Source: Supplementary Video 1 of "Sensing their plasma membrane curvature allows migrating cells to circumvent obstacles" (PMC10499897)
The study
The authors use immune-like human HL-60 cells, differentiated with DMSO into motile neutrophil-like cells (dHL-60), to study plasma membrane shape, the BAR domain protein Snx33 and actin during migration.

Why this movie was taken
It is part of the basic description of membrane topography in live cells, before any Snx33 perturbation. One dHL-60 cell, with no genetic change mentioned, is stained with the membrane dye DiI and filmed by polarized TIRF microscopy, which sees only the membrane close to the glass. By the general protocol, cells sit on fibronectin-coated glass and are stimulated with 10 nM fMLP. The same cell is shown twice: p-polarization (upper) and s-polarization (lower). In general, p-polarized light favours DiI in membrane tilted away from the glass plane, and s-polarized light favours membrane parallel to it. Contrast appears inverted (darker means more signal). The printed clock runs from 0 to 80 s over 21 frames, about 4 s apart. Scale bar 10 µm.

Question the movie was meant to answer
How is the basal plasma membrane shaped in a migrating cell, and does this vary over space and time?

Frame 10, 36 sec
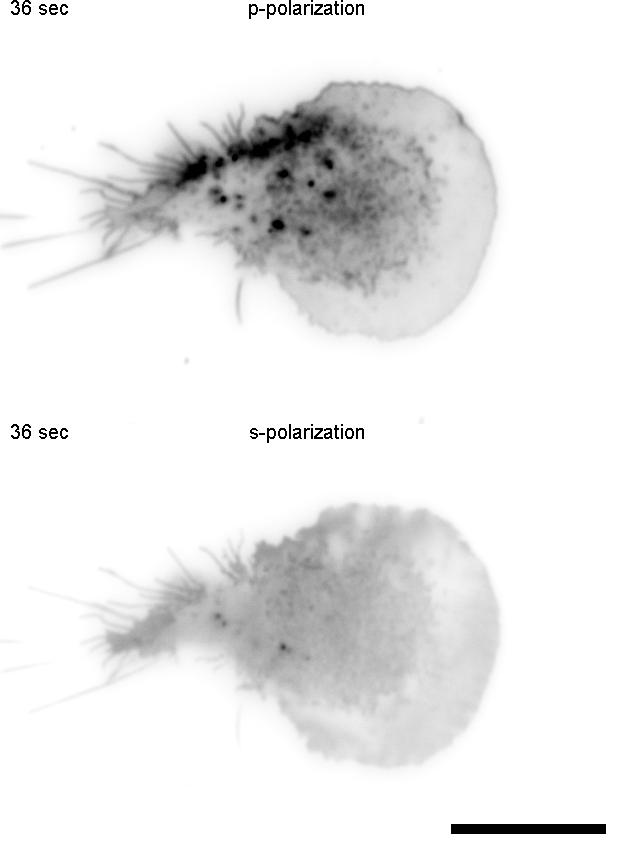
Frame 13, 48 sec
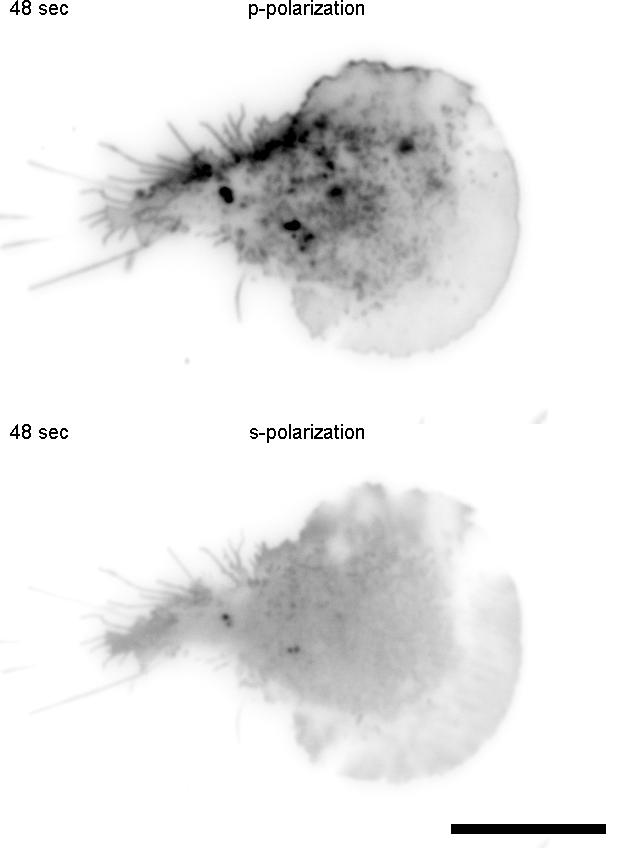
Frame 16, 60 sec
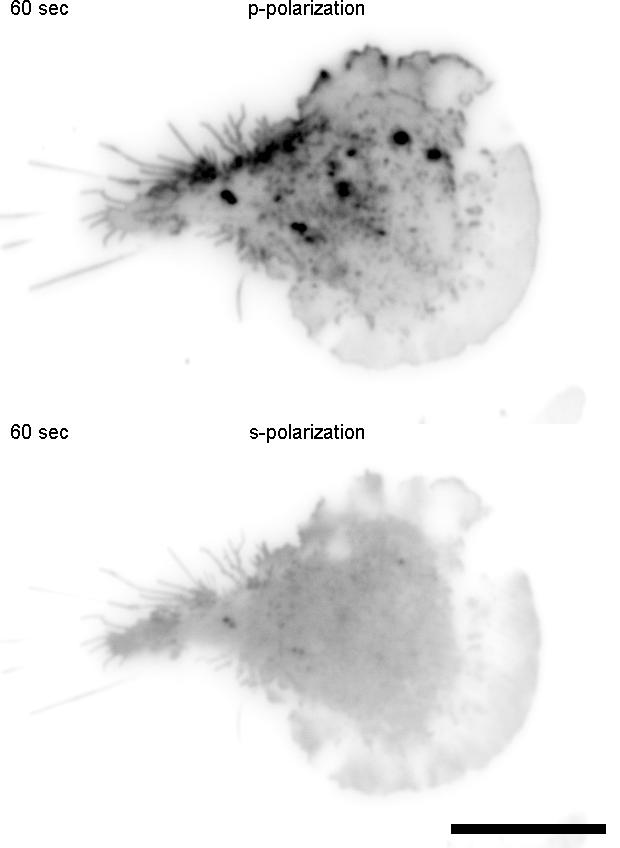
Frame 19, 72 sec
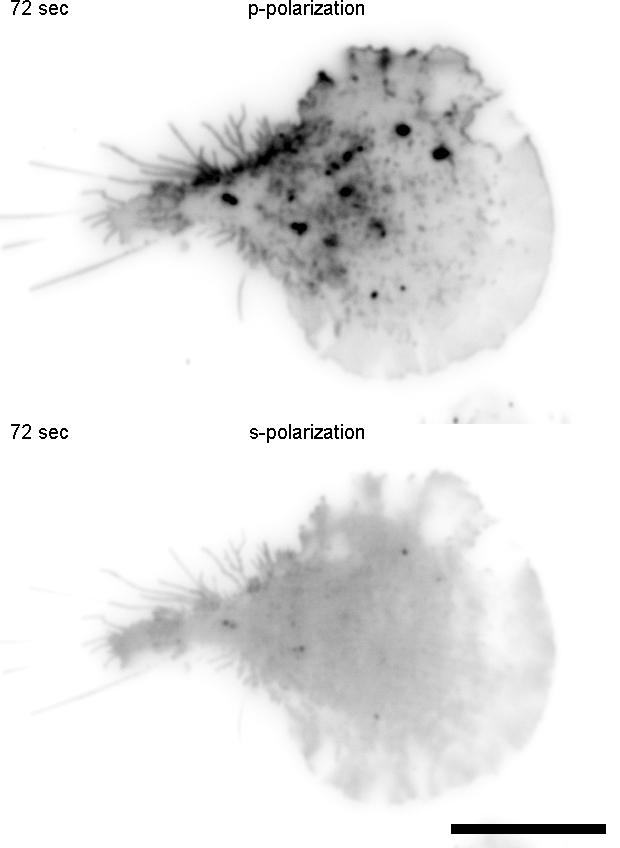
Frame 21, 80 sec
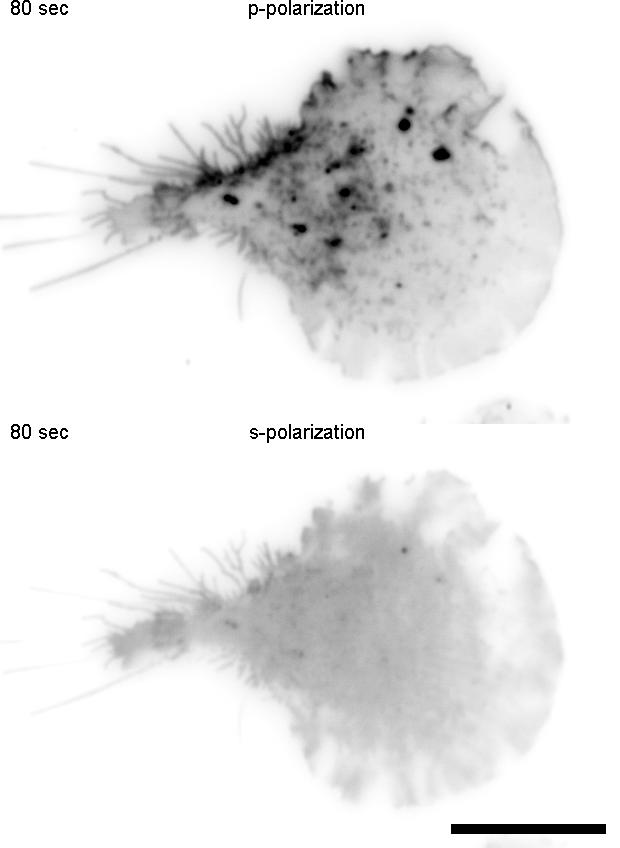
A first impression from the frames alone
A row of p rings and puncta, roughly parallel to the front, precedes the spread of s signal. Seen: p puncta are sparse in the band at 52 s, are distinct at 56 s and form a loose row roughly parallel to the leading edge at 60 s, with faint s spots in the same places. The rings fade by 72 s as weak s signal spreads through the same region. Known: s favours membrane parallel to the glass and p favours tilted membrane. A small dimple touching the glass should therefore give a sloped p ring around a flatter centre. Inference: the raised lamellipodium may re-adhere by nucleating discrete dimple-like contacts that widen and merge, rather than by the adherent border sliding forward. The row could mark an actin arc or a line of nascent adhesions.

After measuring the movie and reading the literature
Lifted cell front touches down in spots
In one migrating neutrophil-like cell, a strip behind the front that had lifted from the glass seems to come back down first at scattered spots up to a micrometre wide, but nothing shows that those spots pull the rest of the strip down.

A crawling neutrophil-like cell does not keep its whole front pressed to the glass. In this movie the strip between the adherent body and the leading rim lifts: s signal in it more than halves between 40 and 56 s, and recovers by 80 s. How does it come back down?

The tests that would decide the matter are missing: no height, adhesion or actin channel, 4 s sampling, one cell. Three other movies were opened and none is polarized. Two tests of the first reader's mechanism could be run, and both went against it. Once the spots exist, s grows no faster there than at matched sites. And the adherent border jumps forward in rows without a p spot (8 of 9) as readily as in rows with one (24 of 33); blob-free rows fill no later.

What survives is the local picture. At 60 s thirteen strong p spots lie loosely 1.9-4.6 µm behind the edge. Ten carry a local s spot, against 23% of random positions. s excess at these sites is absent at 48 s, present at 56-64 s, and gone by 68 s as the surroundings catch up. So the spots are early low points. They do not precede their own s signal: both rise together.

"Row of rings" is too strong. A ring detector finds a single ring, at (472,178), among 9-11 s spots per frame. That one is convincing: p is annular, s is centre-peaked, the s centre climbs from 7 to 41 between 52 and 76 s, and p falls between 64 and 72 s. It shifts about 0.2 µm while the front advances about 1 µm. That fits a dimple flattening on the glass better than p light leaking into s. For the small puncta, bleed-through and vesicles are not excluded, and three outer spots never became s-rich by 76 s.

The best reading is early local touchdown followed by general lowering, about 60%. That touchdown nucleates re-adhesion is perhaps 20%. A roughened sheet settling, with its low points arriving first, explains nearly everything seen. Actin arc and nascent adhesions remain guesses.

The paper mentions only dynamic basal patterns or waves. Fig. 1d shows p stills at 0-16 s, and Figs 2-4 hold no P/S data. Supplementary Fig. 1b-d shows this experiment but was not supplied. The nearest opened work is on adhesive ventral actin waves, whose spots and fronts bring the membrane to the glass in U2OS cells; merging contact points are cited for mast-cell synapses, and membrane height waves were measured in immune cells. This is a single-cell new case of a known kind.

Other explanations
(1) The whole sheet lowers, and its pre-existing low points enter the evanescent field first, with no nucleating role (about 25% as the whole account; also compatible with the touchdown reading). For: s gain after f15 is not higher at blobs; border jumps do not need blobs; the core has similar granular p texture and s/p contrast (0.16 vs 0.14). Against: p blobs are weak at f14 and appear at f15-16; spot A keeps a darker gap behind it until f19.
(2) Vesicles or macropinosomes near the glass (about 10%, not excluded). For: a vesicle could also give a p ring around an s centre, and large p-dark bodies exist. Against: spot A stays nearly put and merges with the s-rich zone. 3 of 13 blobs never become s-rich and could be vesicles.
(3) p-to-s bleed-through (about 5% overall). Not excluded for small puncta, since s/p contrast is the same in core and band. Against it for spot A: s is centre-peaked while p is annular, and the two later move in opposite directions.
(4) Dorsal ridges seen through a thin lamella: SEM shows a honeycomb. Not excluded for p; it does not readily give the s rise.
(5) Smooth sliding of the adherent border: disfavoured (16-20 of 21 rows advance by a step of 12 px or more). But the same jump score appears in 11-15 of 15 rows of the early event, where protrusion is fast and the threshold contour is ragged, so this score does not single out islands.
(6) Drift, bleaching and repeated frames: rejected.

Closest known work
NEAREST, PMC3206032 (opened, passages): adhesive ventral F-actin waves in U2OS. Spots and wavefronts coincide with closer membrane-glass contact by IRM, with integrins. Same: ventral contact arising as spots or waves. Differs: other cell type, about a minute rather than seconds, markers and IRM present, no P/S topography. Left as new: a P/S-DiI view of scattered touchdown behind a lifted neutrophil-like front, in one cell.
PMC6663088 (opened, passages): DiI P/S TIRF of RBL cells on bilayers. It cites protrusions as first contact points whose receptor clusters coalesce, and finds lower P/S where receptor is bound. Same optics and contact-then-merge idea. Differs: synapse, not migration.
PMC5762918 (opened, passages): immune-cell cortical waves with membrane height change by SRIC. Same: ventral membrane rises and falls. Differs: waves, no discrete touchdown.
PMC8185649 (opened, passages): about 230 nm WAVE rings at invagination necks in dHL-60. Differs: actin-inhibited cells, protein rings, membrane leaving the glass.
Abstract openings only: PMC2535565, PMC2684528, PMC8719638, PMC4361759.

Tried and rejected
A check gave no output, probably a timeout; redone in a check. p blobs predicting later s gain: failed. Earlier draft claim that the border "leaps across islands": withdrawn as evidence for nucleation, because blob-free rows jump too (8 of 9, vs 24 of 33 with blobs), rows with and without blobs advance equally (median 29 px), and blob-free rows reach x=470 no later (median frame 20 vs 21). The early event gives jumps in 11-15 of 15 rows. Fixed-threshold island counts: 0-4 islands, insensitive to dim spots. Ring detector: finds one ring only. Early-event blobs show no significant s excess one or two frames later. Blobs are not independent and no multiple-test correction was made, so p values are indicative.

